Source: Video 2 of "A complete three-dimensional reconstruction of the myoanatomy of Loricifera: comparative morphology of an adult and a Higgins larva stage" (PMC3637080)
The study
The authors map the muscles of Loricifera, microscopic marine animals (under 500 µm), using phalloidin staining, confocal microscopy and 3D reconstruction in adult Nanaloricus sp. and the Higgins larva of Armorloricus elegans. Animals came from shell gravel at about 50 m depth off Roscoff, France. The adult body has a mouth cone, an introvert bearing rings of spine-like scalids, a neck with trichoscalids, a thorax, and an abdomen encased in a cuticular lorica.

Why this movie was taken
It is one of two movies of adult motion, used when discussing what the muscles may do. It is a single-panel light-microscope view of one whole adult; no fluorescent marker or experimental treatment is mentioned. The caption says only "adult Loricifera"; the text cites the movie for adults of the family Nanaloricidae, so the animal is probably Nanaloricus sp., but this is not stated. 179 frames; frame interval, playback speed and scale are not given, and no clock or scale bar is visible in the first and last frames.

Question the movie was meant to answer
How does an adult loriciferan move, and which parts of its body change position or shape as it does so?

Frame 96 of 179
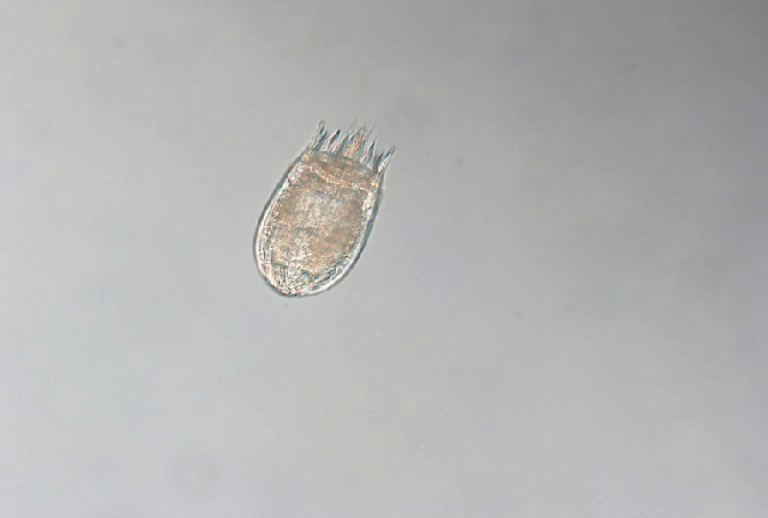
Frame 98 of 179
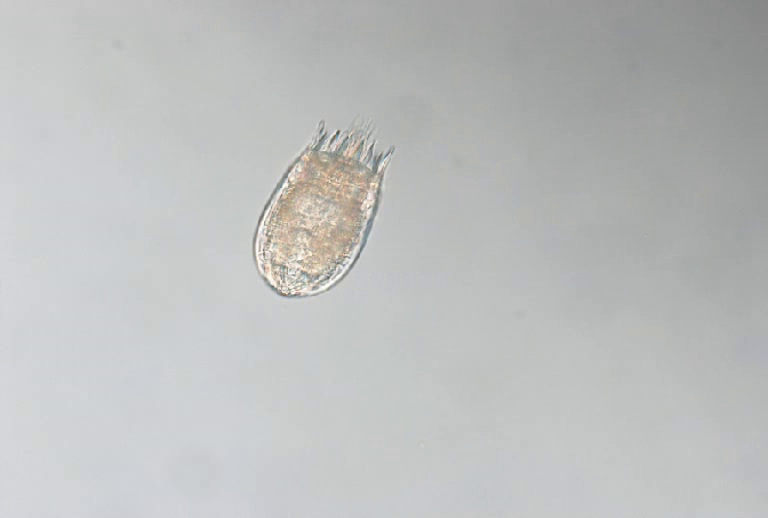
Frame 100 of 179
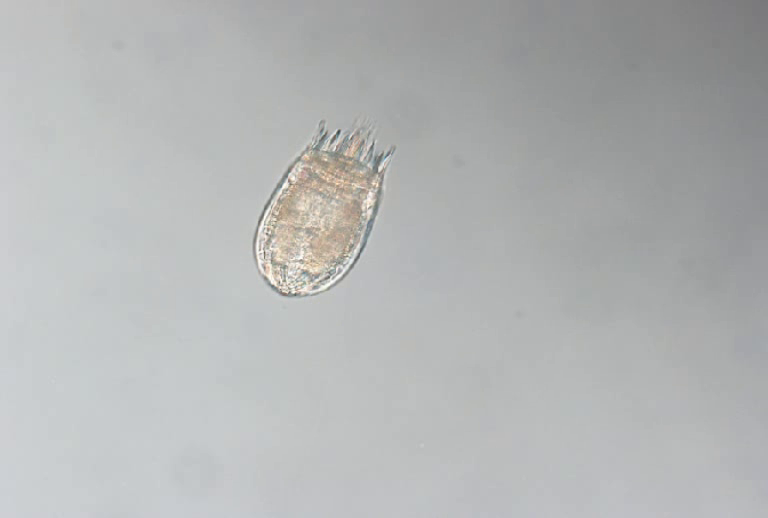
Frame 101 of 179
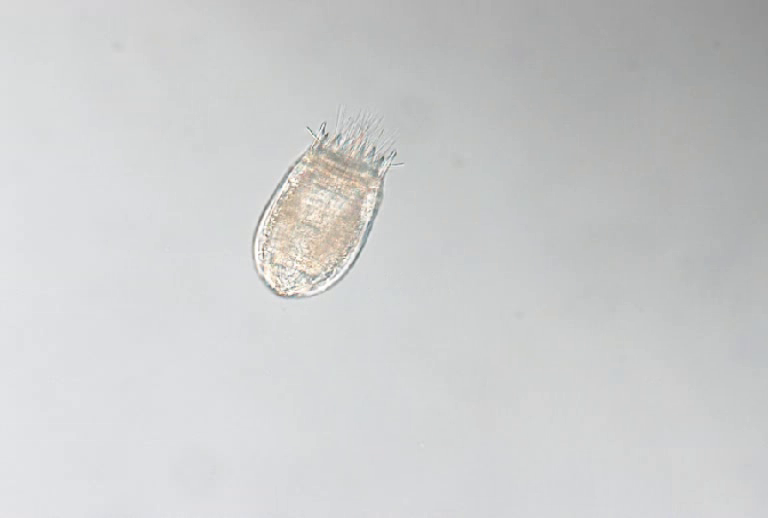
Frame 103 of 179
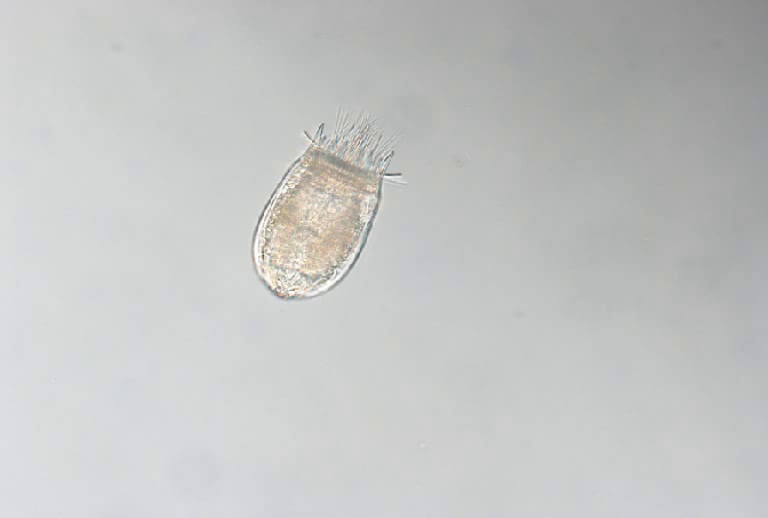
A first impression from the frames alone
Lateral spines swing out of step on the two sides before the third jump. Seen: spines point outward at 101, fold forward at 102 and swing out again at 103, when two stand nearly at right angles on one side. By 107 the spine on one side points outward while one on the other side lies rearward along the lorica. They fold away by 111 while the brush still advances. Inference: unequal sides and a direction opposite to introvert travel suggest active local control. They may be outer scalids or neck trichoscalids, which should lie nearest the opening in a packed head, and could feel, brace or clear the rim. Known: loriciferan spinoscalids have intrinsic muscles (PMC10565385). This is the best place in the movie to test whether they act alone.

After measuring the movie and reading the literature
Neck spines swing backward as head emerges
In one head-emergence event of one tiny armoured animal, stiff neck spines on both sides fold outward and then backward over the shell rim broadly together with the head, so this event gives no good sign that the two sides are controlled separately.

Spine bases could not be tracked, and muscle action cannot be tested in this movie. Everything below rests on one animal and one well-resolved head emergence.

When a nanaloricid pulls in its head, introvert and neck fold into the lorica. The first reader saw thin spines crossing the rim as the head came out and proposed that the sides moved independently, against the travel of the head.

The spines are real. None shows at frames 98-100; they point outward at 101, forward at 102, outward at 103 and rearward by 107, and are not visible at 110.

The two surprising claims fail in this event. First, the animal leans 25-30 degrees in the picture. Measured from the body axis, left and right agree within 17 degrees in 6 of 7 frames; at 107, the frame cited as unequal, they stand at 135 and 139. Frame 102 differs by 52 degrees, on an uncertain pick. Second, the fold at 102 comes when the head itself slips back: brush reach goes 203 to 198 and the cone signal 186 to 180, against jitter of 1-2 pixels. Frame-to-frame changes in angle and head reach are positively related, but strength depends on side and threshold (r 0.55-0.98; not all significant).

Several measurements go against a tight link. One right spine lags its neighbour. The right spine opens 22 degrees between 101 and 103 while brush reach falls slightly. The right side vanishes first. During the earlier retraction, frames 70 and 74 show no spines at the reaches (54 and 59 pixels) where 105 and 107 show them, though those frames are blurrier. Frame 18 looks unequal on the two sides. Head extension alone therefore does not fix spine position in every event.

The source paper supplies the identity: Fig 3A labels trichoscalids crossing the rim, oriented posteriorly with the introvert almost fully retracted; Figs 2A and 4A look alike. The authors suggest the neck circular muscle might move them. A related paper gives 15 trichoscalids, seven double. The intrinsic-muscle statement the first reader cited concerns spinoscalids.

The simplest account is a trichoscalid ring swinging outward and rearward as the neck unrolls. Passive rolling and neck-muscle help cannot be separated. What is left as new is a frame-by-frame course, in one event, of a posture already printed.

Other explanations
1. Independent side-by-side muscular control (first reader). For: right dark spine lags its neighbour; right side disappears first; frame 18 looks unequal; frames 70 and 74 lack visible spines at reaches where 105 and 107 have them. Against: 6 of 7 frames agree within 17 deg and changes share sign in 5 of 6 steps. About 0.08.
2. Ring-wide active movement by the neck circular muscle, as the source paper suggests it might do. The different state in retraction (70, 74) would fit, but focus is worse there. Compatible with coupling, not separable here. About 0.25.
3. Outer spinoscalids rather than trichoscalids: position at the rim behind the brush and Fig 3A argue against. About 0.1.
4. Focus or splice artefact: brightness steps at 100-101, but crisp spines persist through at least seven frames. About 0.03 for the event; focus may explain disappearances.

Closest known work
Nearest: PMC3637080 (source, opened). Same: structures, end postures, proposed muscle. New here: only the frame-by-frame course in one event. PMC8099068 (opened, passages): trichoscalid anatomy and a live Nanaloricus video in different retraction stages; no trichoscalid motion in the passages read, video not viewed. PMC10565385 (opened, passages): spinoscalids associated with intrinsic muscles, no trichoscalid passage found, so it does not bear on these spines. Searches found no trichoscalid kinematics; coverage is open papers only.

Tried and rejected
Automatic detector for rearward angles: fails its spine-free control. Automatic body axis for 70-76: failed, replaced by hand-read rim points. Reach in a check has a 68 px ceiling, reached by frame 18 and nearly by 71-73, so those are not compared. Video 1 too coarse.

